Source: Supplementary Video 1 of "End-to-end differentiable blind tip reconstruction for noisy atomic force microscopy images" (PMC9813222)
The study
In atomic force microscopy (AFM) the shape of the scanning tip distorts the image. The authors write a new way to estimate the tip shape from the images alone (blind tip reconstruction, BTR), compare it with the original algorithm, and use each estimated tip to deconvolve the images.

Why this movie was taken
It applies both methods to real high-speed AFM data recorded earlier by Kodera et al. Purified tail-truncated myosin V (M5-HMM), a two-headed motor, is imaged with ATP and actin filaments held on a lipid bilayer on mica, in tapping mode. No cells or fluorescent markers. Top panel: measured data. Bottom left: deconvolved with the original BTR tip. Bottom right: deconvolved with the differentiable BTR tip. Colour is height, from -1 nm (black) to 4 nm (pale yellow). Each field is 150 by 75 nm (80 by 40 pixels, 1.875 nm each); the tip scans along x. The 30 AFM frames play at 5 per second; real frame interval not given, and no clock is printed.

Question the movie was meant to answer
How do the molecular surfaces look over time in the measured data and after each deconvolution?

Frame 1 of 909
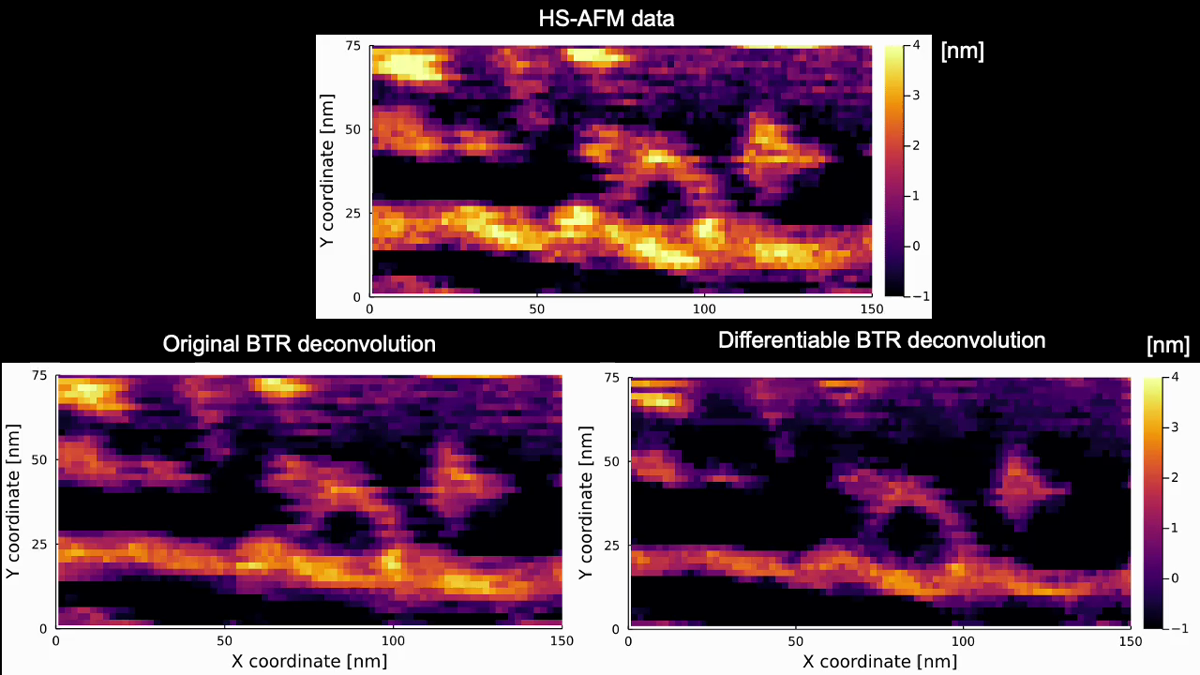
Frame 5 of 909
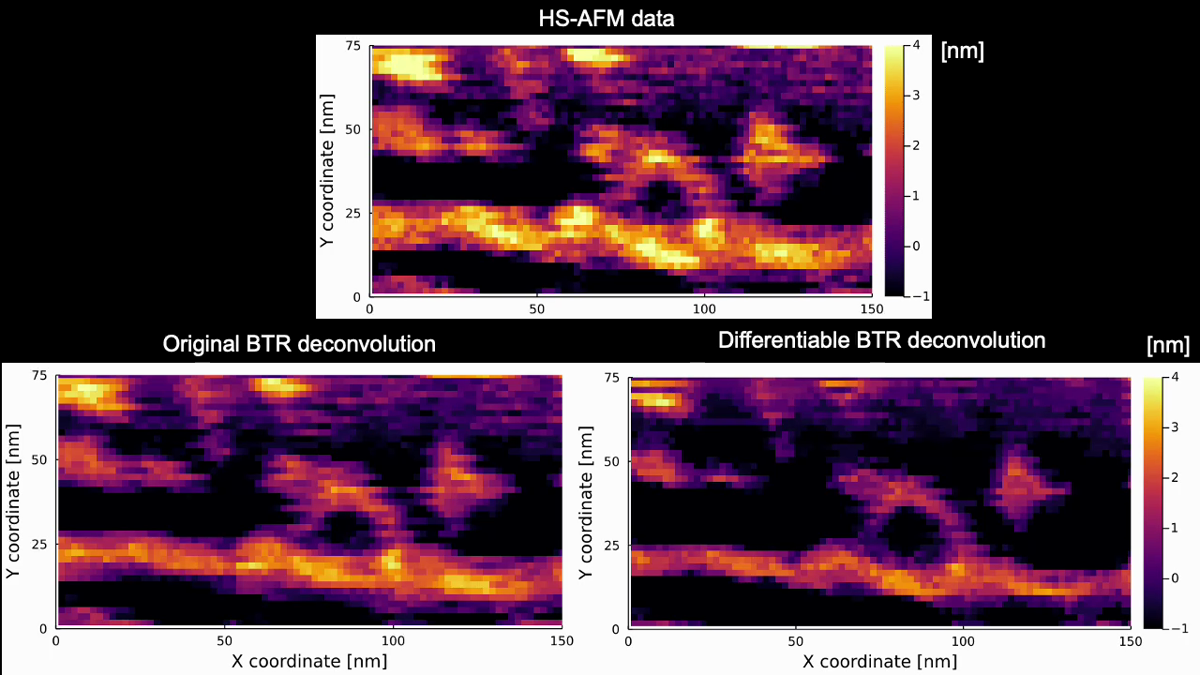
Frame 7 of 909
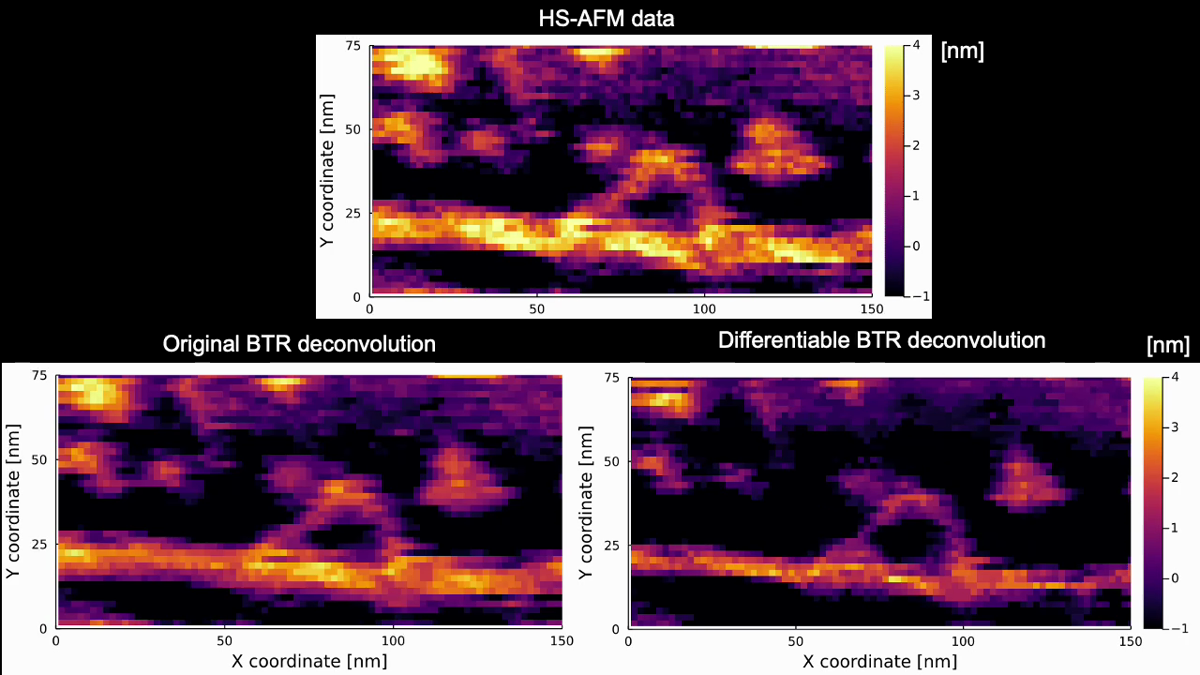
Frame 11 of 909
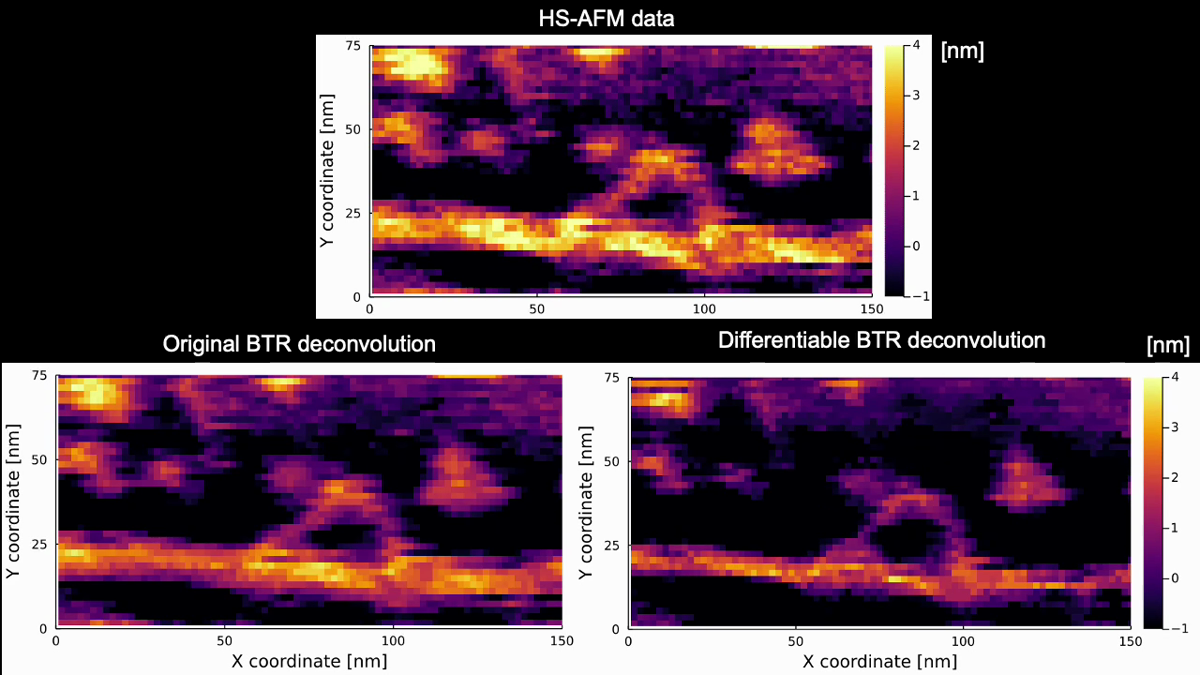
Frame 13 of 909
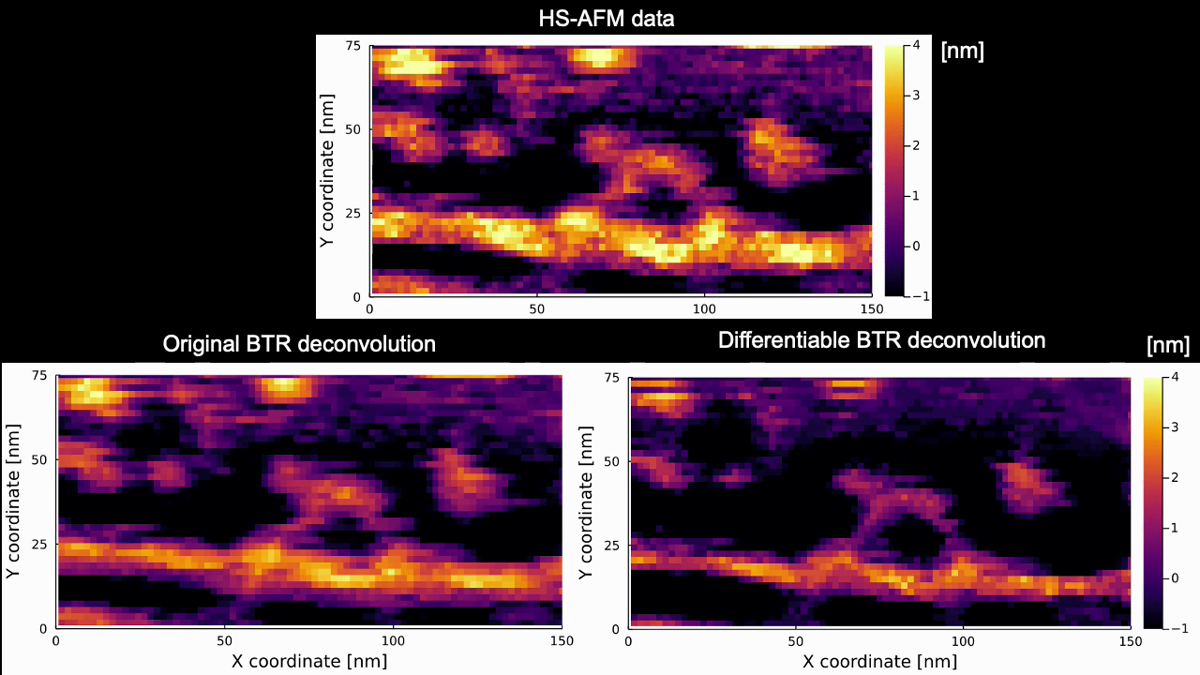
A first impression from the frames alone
The presumed obstacle looks too large and too changeable for one streptavidin. Seen: the body is roughly 25 nm across, about twice the rear knob. It is triangular in early scans (1-32), later runs obliquely with separate lobes (63-135), and sometimes surrounds a small hollow (116, 239, 301). Established: a streptavidin tetramer is about 5 nm across, so even with the broadening seen on actin one tetramer should resemble the small knob. Inference: it may be a cluster of two or more streptavidins that shift, or another adsorbed protein such as a second or damaged M5-HMM. Its identity matters because it is credited with delaying the step and overlaps the final apex.

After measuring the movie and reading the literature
Obstacle before myosin V is a shifting cluster
In this one recording, the lump on the membrane ahead of the walking motor has about four times the volume of either nearby single knob, needs at least three lobes to describe it, and opens by several nanometres before the motor steps, so it is probably a loose group of molecules rather than one streptavidin, although nothing here tests what it is made of.

What the body is made of and what moves it are not tested here: that needs a streptavidin-free or labelled control, and there is one body in one movie.

In this assay myosin V walks along actin on a lipid bilayer carrying streptavidin, some added as a moderate obstacle. The first reader thought the body ahead of the motor too large and changeable for one streptavidin. The pixels support that. The movie is 30 AFM frames looped five times, so two of the reader's three hollow frames are later-loop repeats and the three show two distinct scans.

Size. In 27 of 27 pre-step scans the body has more than twice the volume of either isolated knob; the medians are 3.5 and 4.0 at equal height. It is wide, not tall, and original-tip deconvolution keeps the ratio.

Lobes. Held-out scans need one knob-shaped blob for each knob and at least three for the body.

Change. The right and low lobes separate from 10 to 16 nm; 11 of 11 late scans exceed every early one. Top and low separate from 10 to 13 nm (9 of 11). Right-to-top shows no trend. Three blob widths and both deconvolved panels agree in direction. A hollow appears in 0 of 7 early, 2 of 9 middle and 5 of 11 late scans, so it is intermittent.

Against. The scans are serially correlated (circular-shift p 0.04). The spacing of the two knobs has no trend but wanders by 3 nm. Objects near the top shift left by 4-5.5 nm, so the field is not perfectly stable. That shift would move the top of the body left, whereas its top and right lobes move right. Rigid rotation plus shift explains part of the change but leaves nearly twice the noise.

Identity, inferred. Authors fitting the same data call the upper-left and upper-right obstacles streptavidin molecules. Three or four would fit the heights and lobes. But the motor's own arch has a similar display volume, so a collapsed M5-HMM is not excluded, and positive lipid made weak adsorption possible.

In print. Fig. 6a shows the body unlabelled; Fig. 6h labels only the rear knob. The review of this assay speaks of the swinging head being halted by 'a streptavidin molecule', a halt within the step, so the long wait before AFM 28 need not be due to the body (inference). Kodera 2010 could not be read.

What remains new is small: the multi-lobe size and slow opening of one obstacle, a caution against treating it as one fixed molecule.

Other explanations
1) Another protein (collapsed or damaged M5-HMM, a head with neck, an actin fragment), about 0.25. For: the motor's own arch has a similar display volume (875-1361 nm3 in AFM 23-27, generous box), so volume does not exclude it; a conformational change of one molecule would also change lobe spacing; positive lipid favours weak sideways M5-HMM adsorption. Against: M5-HMM is reported never to bind the bilayer without that lipid; knob-like lobes, no thin neck seen; called streptavidin in print.
2) One tetramer broadened or multiplied by the tip, about 0.05. Against: two knobs at similar y in the same scans stay single. Some estimated tips are two-peaked in y, but such a tip would double the knobs too.
3) Tip change or scan distortion makes the shape change, about 0.12. For: upper objects shift left 4-5.5 nm and knob spacing wanders 3 nm. Against: that gradient would carry the top lobe left relative to the low one; the top and right lobes instead move right, and the wander is not monotonic while the opening is.
4) Parachuting streaks and noise, about 0.05 for the trend; they do spoil single scans (for example AFM 13, 23, 24).
5) Cause of the shift - thermal, tip pushing, or contact with the leading neck - open. HS-AFM can break monodentate streptavidin-biotin bonds (a check abstract).

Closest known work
PMC9100425 (opened, passages read), nearest: fits an image from the same data and says the high regions at upper left and upper right of myosin are streptavidin molecules. Same object and identity; no size, count or change over time.
PMC4256461 (opened, passages read): review of the assay with matching scan (150 x 75 nm, 80 x 40 pixels, 7 fps, 1 micromolar ATP, Fig. 9); extra streptavidin as moderate obstacles, head halted by 'a streptavidin molecule' during its swing. Speaks of one molecule; no shifting group in the passages read.
PMC7496922 (opened, passages read): HS-AFM tip raises streptavidin-biotin dissociation; DNA origami, not bilayer.
PMC9316181 (opened, passages read): streptavidin on biotin bilayers; cites HS-AFM of streptavidin 2D crystals (titles only).
Left as new: the measured multi-lobe size and slow opening of this one obstacle. Kodera 2010 (Nature) was not available, so it may describe or show this.

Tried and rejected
Later loops as repeats (identical frames). Hollow as a constant feature (7 of 27 scans only). A fifth lobe (goes to background or splits a lobe). Rigid shift plus rotation (held-out residual 0.60-0.64 against 0.34 noise; it does explain part, down from 0.82). Naive rank p values (scans are serially correlated; circular shifts give 0.04). Fixed neighbours as a perfect ruler (they wander about 3 nm mid-movie). Absolute protein mass (floor clipped, tip broadening). Differentiable-tip volume ratios (knobs nearly erased). Fate of the body when the motor lands, AFM 28-30: its right lobe site stays 1.7-2.2 nm high but the apex overlaps it, so it cannot be told.

